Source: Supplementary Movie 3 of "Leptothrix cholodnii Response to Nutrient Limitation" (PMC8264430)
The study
The authors grow Leptothrix cholodnii SP-6, a bacterium that can form chains of cells wrapped in a self-secreted sheath, in microfluidic chambers. They abruptly remove one nutrient at a time from a defined medium (MSVP) and film how the cells grow.

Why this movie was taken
It is the potassium-depletion case. SP-6 cells, pre-grown in full MSVP for 2 days, are in MSVP-K, in which the potassium phosphate is replaced with sodium phosphate. The view is a single panel showing one chamber, about 100 µm × 100 µm and only about 1.3 µm high, so that cells grow in one plane and not over each other. The paper mentions no fluorescent label for this movie; it appears to be a greyscale transmitted-light recording. The microscope is held at 25°C. The printed clock runs from 00:00 to 09:55, apparently hours:minutes, which fits about 5 min per frame over 120 frames. The length of the scale bar is not stated in the caption; the chamber width can serve as a guide.

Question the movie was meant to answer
How do SP-6 cells grow, divide and arrange themselves over time when potassium is removed from the medium?

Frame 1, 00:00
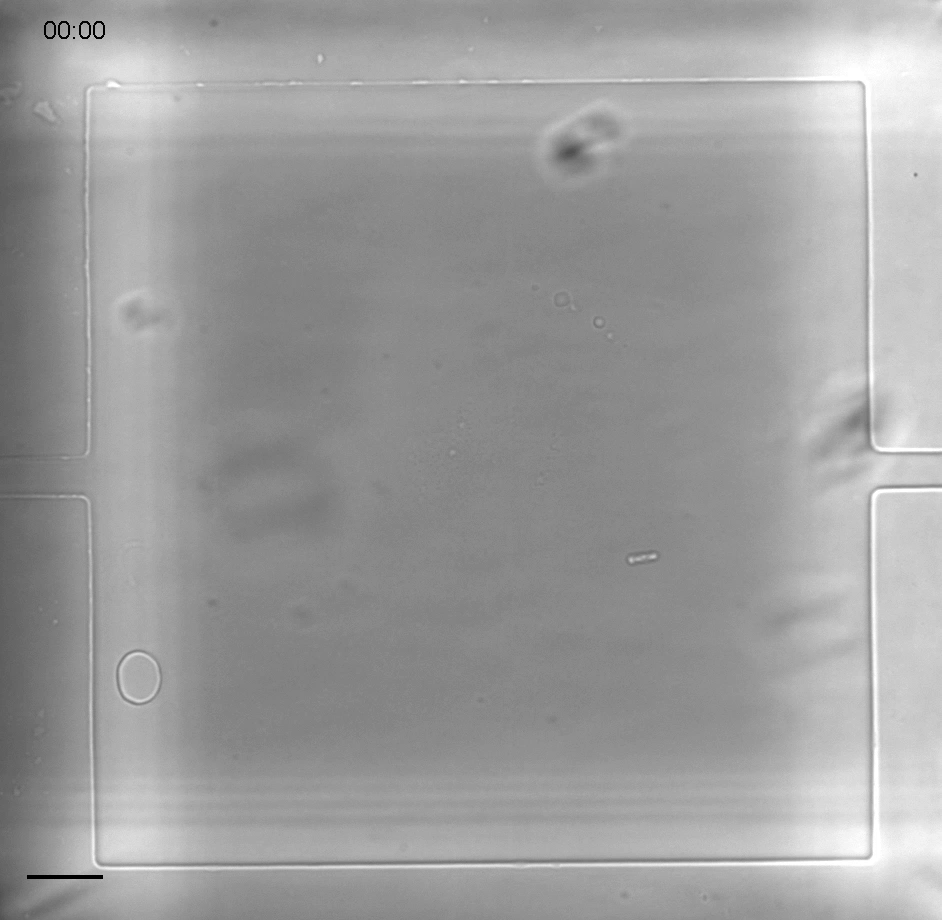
Leptothrix cholodnii SP-6 is a rod-shaped bacterium that elongates, divides across its long axis and can keep its daughters end to end as a chain. In earlier work on this species, cells secrete fine fibrils that entangle into a sheath around the chain. Here the cells must grow in a single plane, in a chamber barely taller than a cell, with narrow channels on two sides.

The experiment removes potassium, the main cation of bacterial cytoplasm. It sustains turgor, balances the charge of glutamate and nucleic acids, and supports ribosomes and many enzymes. Sodium replaces it in the medium but usually cannot do these jobs inside the cell. Because each new cell volume needs its own potassium, stored ions should be diluted by growth unless the cells scavenge traces.

At the start, one clear rod lies alone in the chamber, about 4 µm long by the chamber's width, so it is either a single cell or a pair not yet separated. Bright spots within it, strongest near its ends, may be storage granules, though no stain identifies them. No chain or sheath is visible; a thin sheath could escape transmitted light. The large smooth oval near the chamber wall is far too wide to be an SP-6 cell. Growth cannot be judged yet.

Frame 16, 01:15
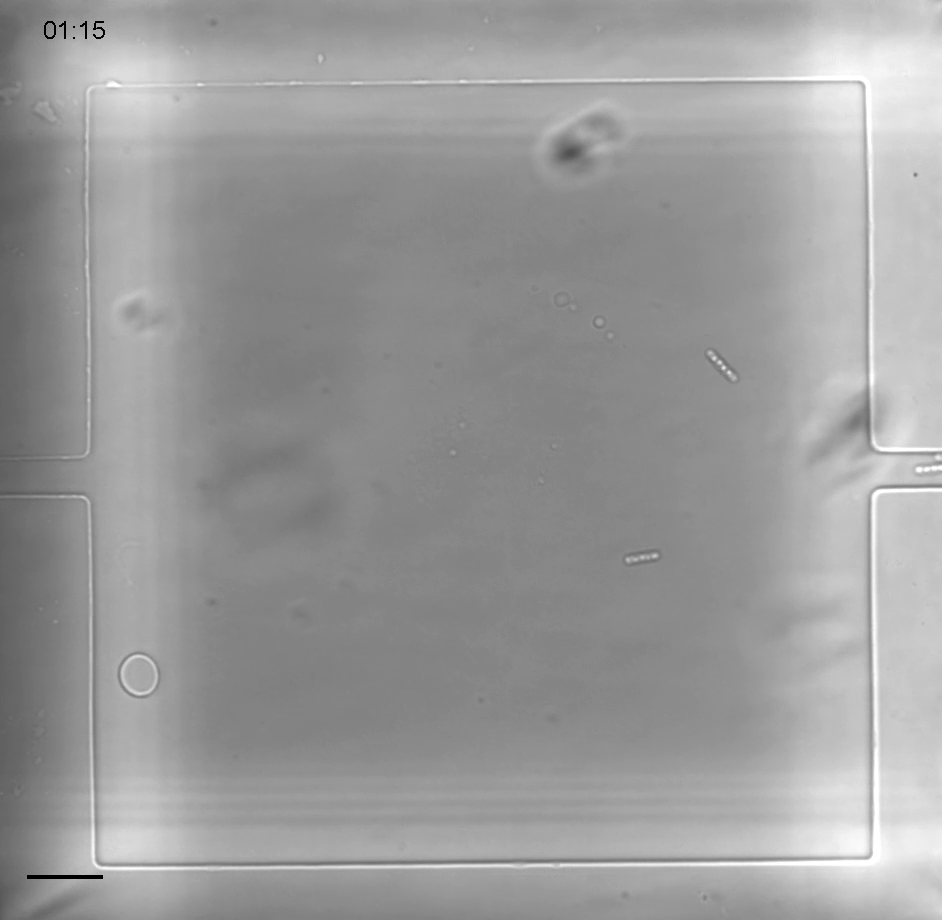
The resident SP-6 cell keeps growing without supplied potassium, but slowly. It lengthens from about 3.8 to 4.4 µm in 75 minutes, shows no clear division and stays in place. At that pace it would need about five hours to double. Potassium already in its cytoplasm, or traces left in the chamber, probably support this growth, and so early a pace cannot yet show whether depletion slows it; recovery from loading is as likely.

The second rod is an immigrant, not a daughter. It appears in the side channel, is at the chamber mouth by 00:40 and inside by 00:50. It then covers less distance with each step, as a cell carried by flow would when the current spreads into a wider space. Slow active movement remains possible, since L. cholodnii can be motile. More cells now wait in the channel.

Both rods contain a row of bright bodies, clearest in the newcomer. They fit storage granules such as polyhydroxybutyrate, known in Leptothrix, but could partly mark cell boundaries. The oval near the wall is shrinking, which suits a bubble or droplet.

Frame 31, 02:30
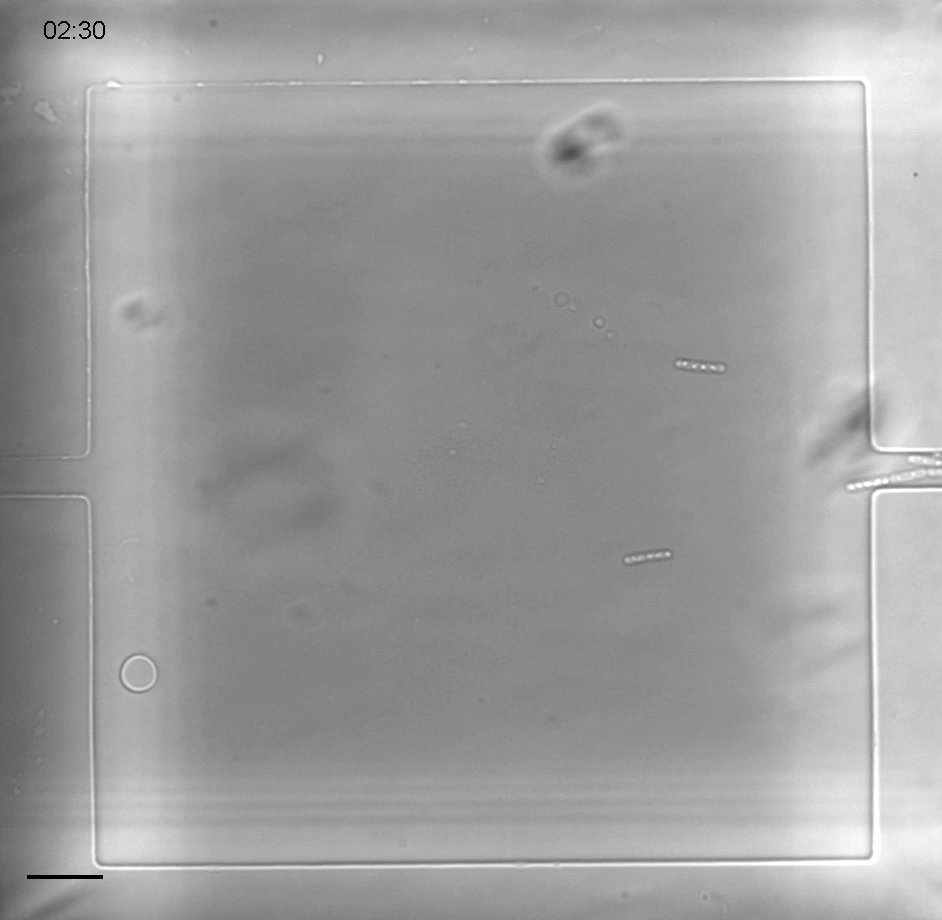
Both SP-6 rods keep elongating two and a half hours in, so they are not arrested by the missing potassium. The resident goes from about 4.4 to 6 µm, a gain of some 35% that is about twice its previous rate, and the immigrant gains roughly 1 µm. Growth is therefore already speeding up, which fits cells leaving a lag; internal or trace potassium probably still suffices. Neither rod separates, though septa could be hidden among the granules.

The immigrant appears to have become anchored by one pole. From about 01:30 its channel-facing pole hardly moves while the other swings round, mostly between 01:50 and 02:20. Flow or thermal motion could turn a rod tethered this way. The resident also holds one pole still and gains length at the other. SP-6 is known to attach through surface nanofibrils, which are not resolved here.

In the channel, cells aligned end to end form a filament over 12 µm long, whose tip advances smoothly into the chamber. Growth pushing from behind fits that steady pace, although flow may help.

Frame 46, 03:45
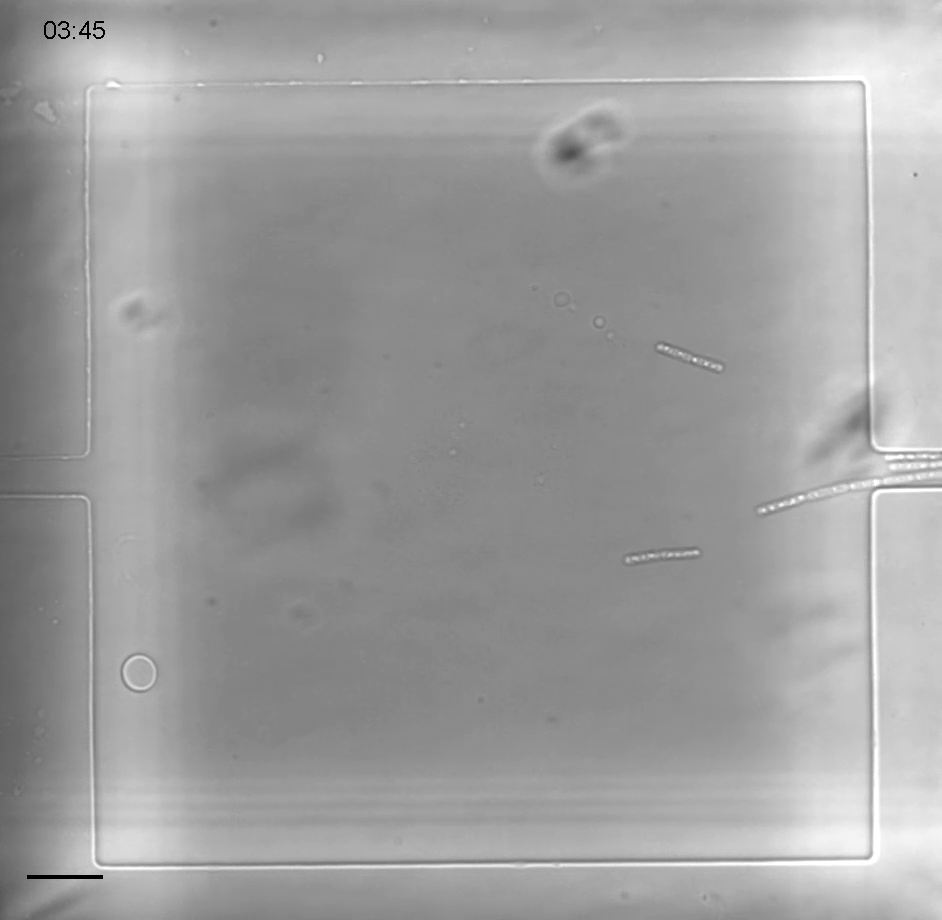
Both rods are speeding up rather than running short of potassium. In 75 minutes the resident lengthens from about 6 to 10 µm and the immigrant from about 6.5 to 9 µm. The resident's proportional gain, about 65%, follows gains of about 17% and 35% over the two earlier intervals, a steady rise that fits recovery from a lag. Reserves, scavenging by high-affinity uptake or trace potassium could supply this growth, but nothing here separates them.

Neither rod splits. In the resident a narrow granule-free break now stays near the middle as both halves lengthen, as expected if it has divided once, probably soon after 03:00, and its daughters remain joined. The septum itself is not stained, so one elongating cell with uneven granules is not excluded. The slight bow would suit a jointed chain or a flexible filament. Both rods still keep one pole nearly fixed, supporting polar attachment; the immigrant pivots about its own between 02:40 and 02:55.

The channel filament's tip advances another 12 µm, steadily and slightly faster late on. This strengthens the case for growth-driven pushing, with flow perhaps contributing to its gentle curve. Other filaments now lie parallel beside it.

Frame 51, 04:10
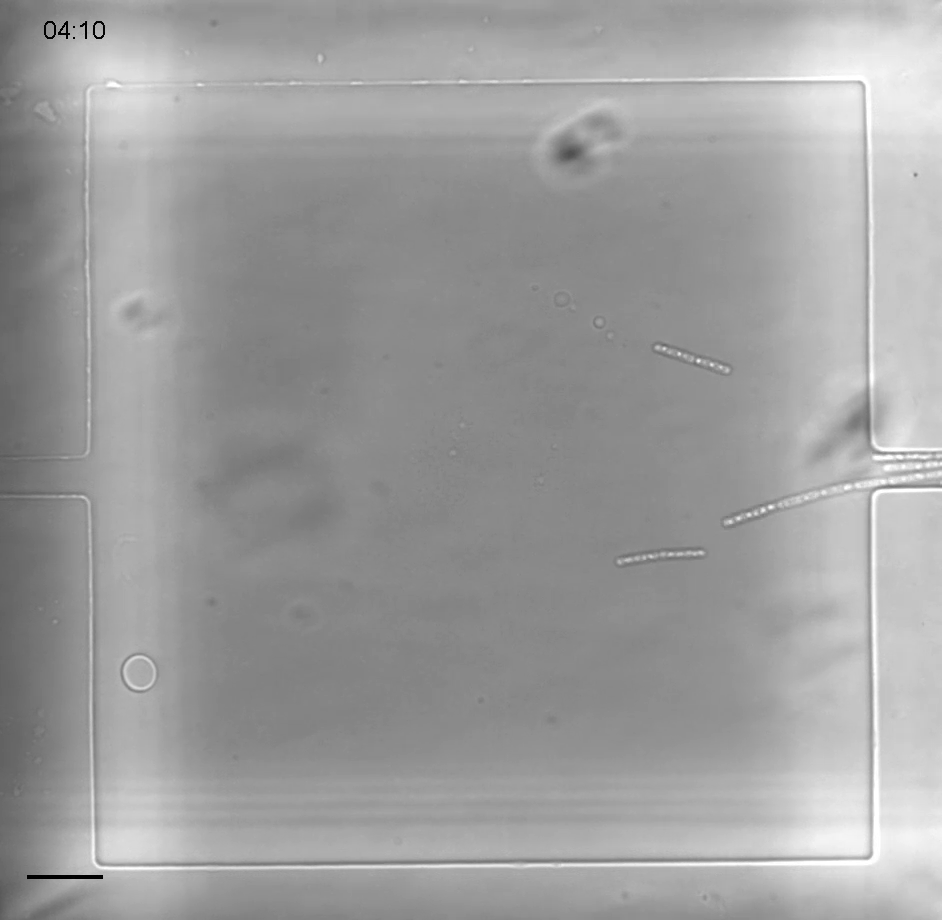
The cells are still growing nearly exponentially after four hours without supplied potassium. In 25 minutes the resident lengthens from about 10 to 11.5 µm and the immigrant from about 9 to 10.5 µm, each roughly 17%. That implies a doubling time near 110 minutes: the resident holds its pace, while the immigrant has caught up. Any dilution of internal potassium is not yet limiting elongation. Neither rod separates.

Both poles of each rod now shift, one about 1.2 µm and the other about 0.4 µm. Strict attachment at the very tip therefore looks less likely than a grip nearer one end, or slipping.

The leading filament's tip advances almost 5 µm, more than its 15 µm inside the chamber could add at the rods' rate, so growth in the channel segment probably contributes. Its neighbours advance less, one just reaching the mouth. Such unequal speeds argue against flow simply carrying them together, although different anchoring could also explain this.

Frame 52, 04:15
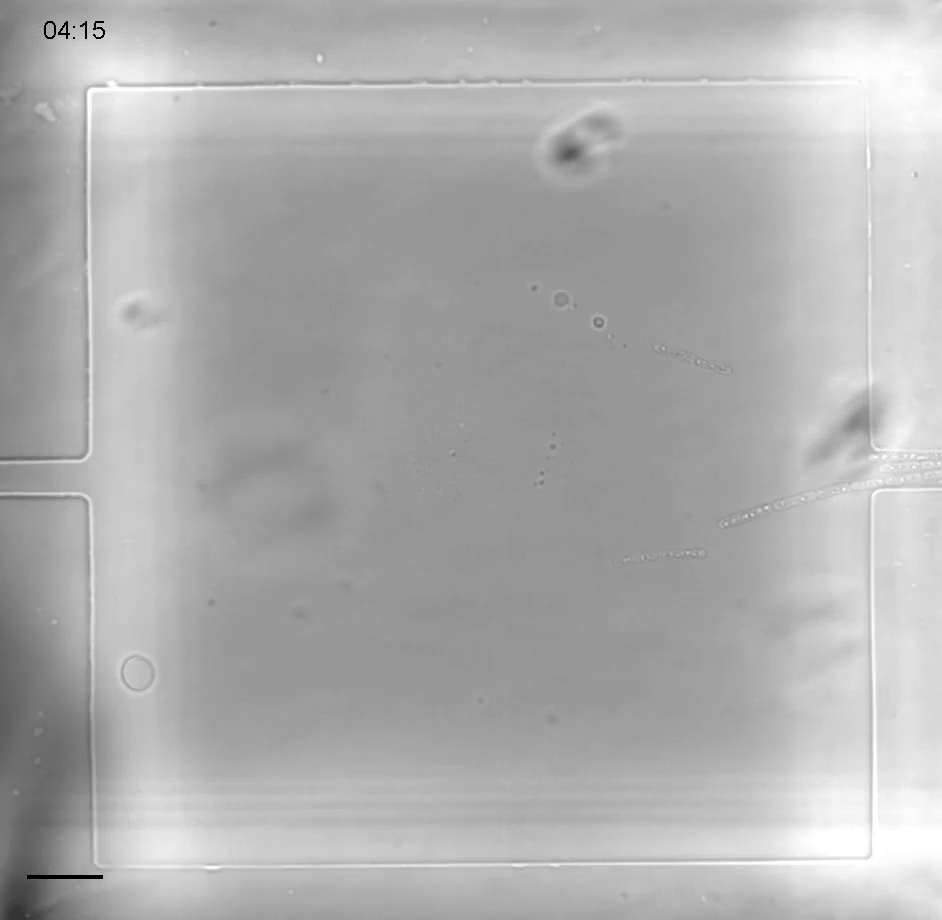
The SP-6 cells show no abrupt response to potassium removal in these five minutes. Both rods and the filaments turn pale together, which could be mistaken for lysis or loss of cytoplasm. However, the droplet's rim and the chamber walls change contrast at the same moment, so this is a focus shift. The cells also keep their length and course, with no shrinkage to suggest lost turgor. The small round bodies near the immigrant were already faintly present, so they are not newly released cell contents.

At the earlier doubling time of about 110 minutes, each rod should gain only about 0.3 µm, too little to measure against the blurred poles. The leading filament's tip does appear to advance, by about 0.6 µm, which fits continued pushing from behind; its apparent slowing from roughly 1 µm per five minutes is within the focus uncertainty. The rows of granules remain visible along the cells, but division sites do not.

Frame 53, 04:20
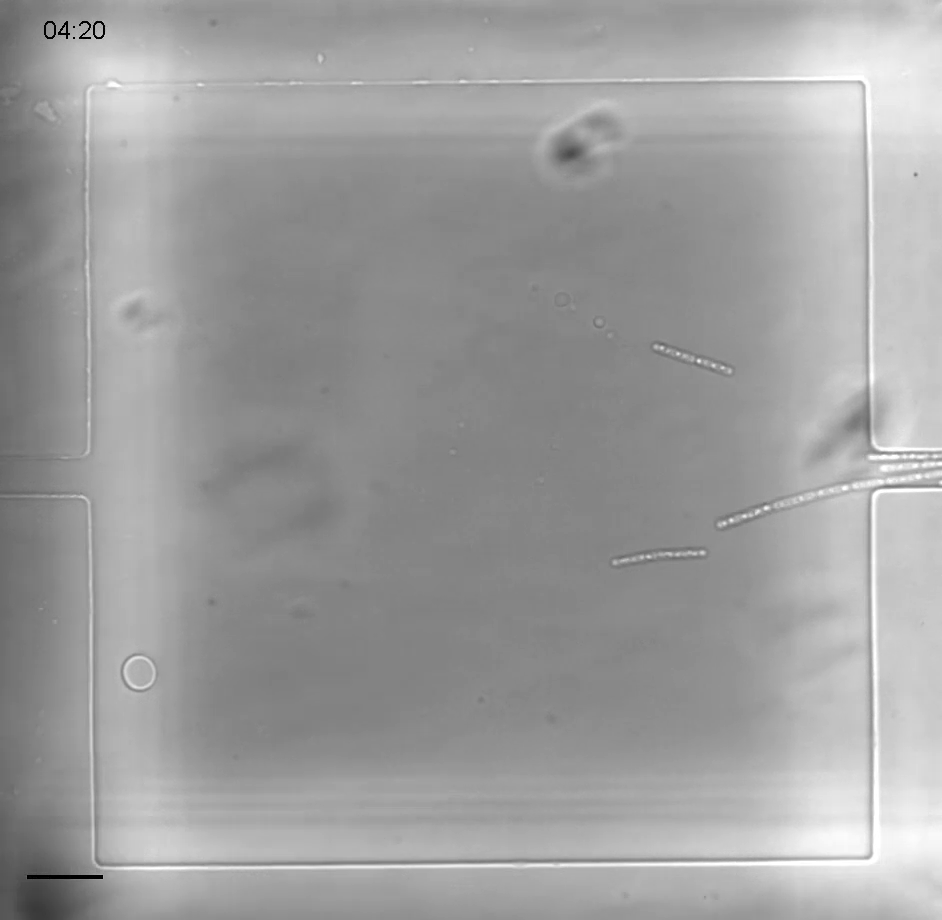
The SP-6 cells come through this interval intact and probably still growing, with no sign of collapse from potassium loss. Both rods and the filaments regain full contrast and sharp outlines as focus returns, so their earlier paleness was not lysis or lost cytoplasm. The small round bodies beyond the immigrant fade over the same step, which suggests they lie at another depth and are not material shed by the cell.

The resident is now nearly 12 µm long and the immigrant about 10.5 to 11 µm. Both are compatible with the earlier doubling time, but five minutes of growth is close to the measurement limit. Neither rod has separated or visibly bent at a joint, and the rows of granules still hide any septa.

The leading filament's tip moves only about 0.4 µm further. Together with the previous step this is slower than before, possibly from weaker pushing or more drag, but refocusing leaves a real slowdown unproven.

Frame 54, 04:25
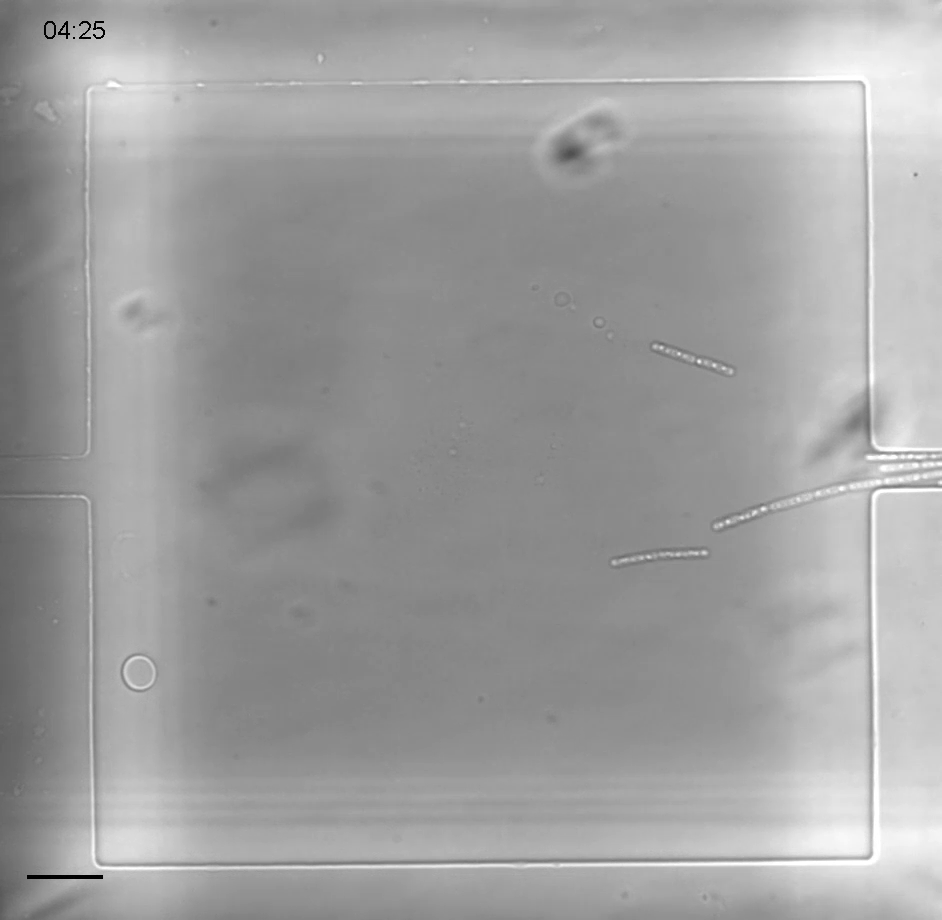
The cells are still elongating in potassium-free medium, with no sign of arrest or division. Focus is similar at both times, so small gains are easier to trust. The resident extends to about 12 µm and the immigrant to nearly 11 µm, each adding roughly 0.3 µm. That is what a doubling time near 110 minutes predicts, although it remains close to the measurement limit. Both rods stay straight or gently bowed and in one piece, so their turgor appears to be holding.

The leading filament's tip advances about 0.6 µm, giving only about 1.6 µm over the last 15 minutes, roughly half its earlier pace. This makes the slowdown more credible. Growth of the 20 µm or so already inside the chamber could now account for the whole advance, so less push is probably arriving from the channel, perhaps because of friction or anchoring. With both rods still growing, this is weak evidence of potassium shortage.

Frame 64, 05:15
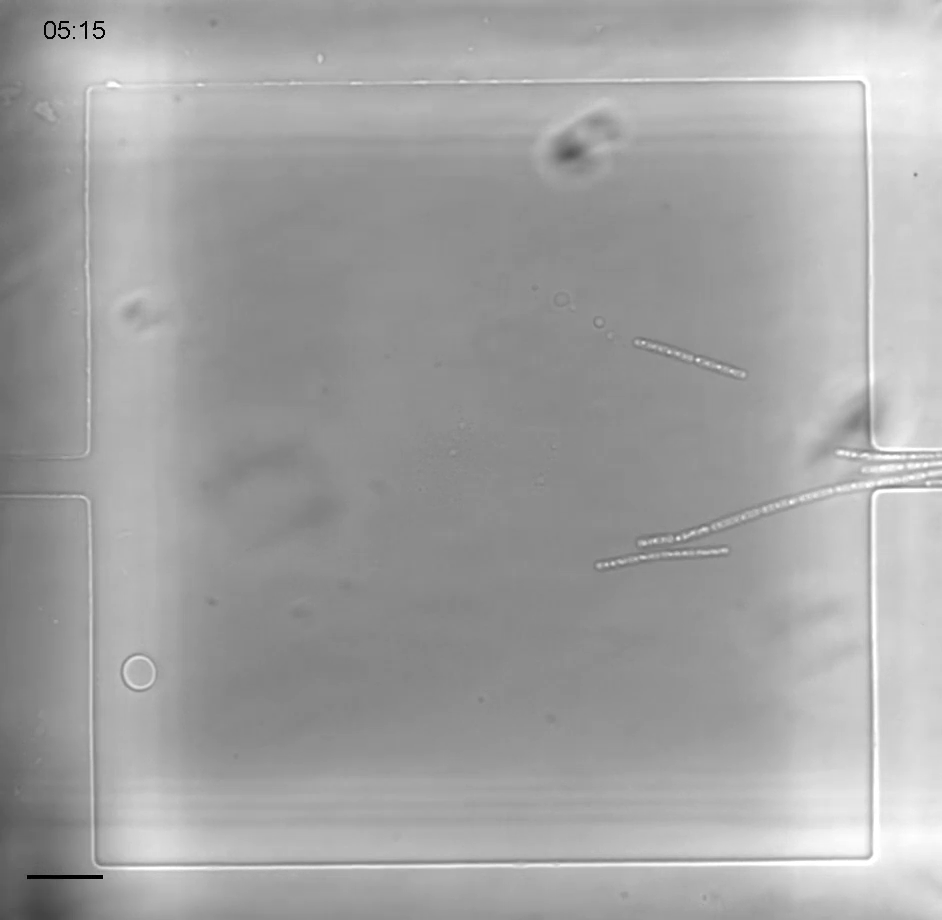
More than five hours in, potassium removal still has not visibly limited growth. In 50 minutes the resident lengthens from about 12.5 to 17.5 µm and the immigrant from about 11 to 15 µm, close to the earlier doubling time of 110 minutes. Both poles of each rod move outward by similar amounts, which fits growth distributed along the length of a chain, and argues against attachment at one tip. Neither rod separates, but each now shows a lasting narrow break in its row of granules near the middle. These fit the boundary between two joined halves, so both rods have probably divided at least once without parting.

The leading filament's tip advances about 10 µm, so the slowdown suggested at 04:25 did not last. Growth of its part inside the chamber would supply perhaps 7 to 8 µm, leaving the channel segment to push the rest. Around 05:00, its end turns to run beside the resident, with a bend about 5 µm behind the tip that falls at another such break. Its outline comes to within a fraction of a micrometre of the resident as it turns, so steric or fibril-mediated deflection is likely, though true contact cannot be resolved. Two neighbouring filaments also push into the chamber.

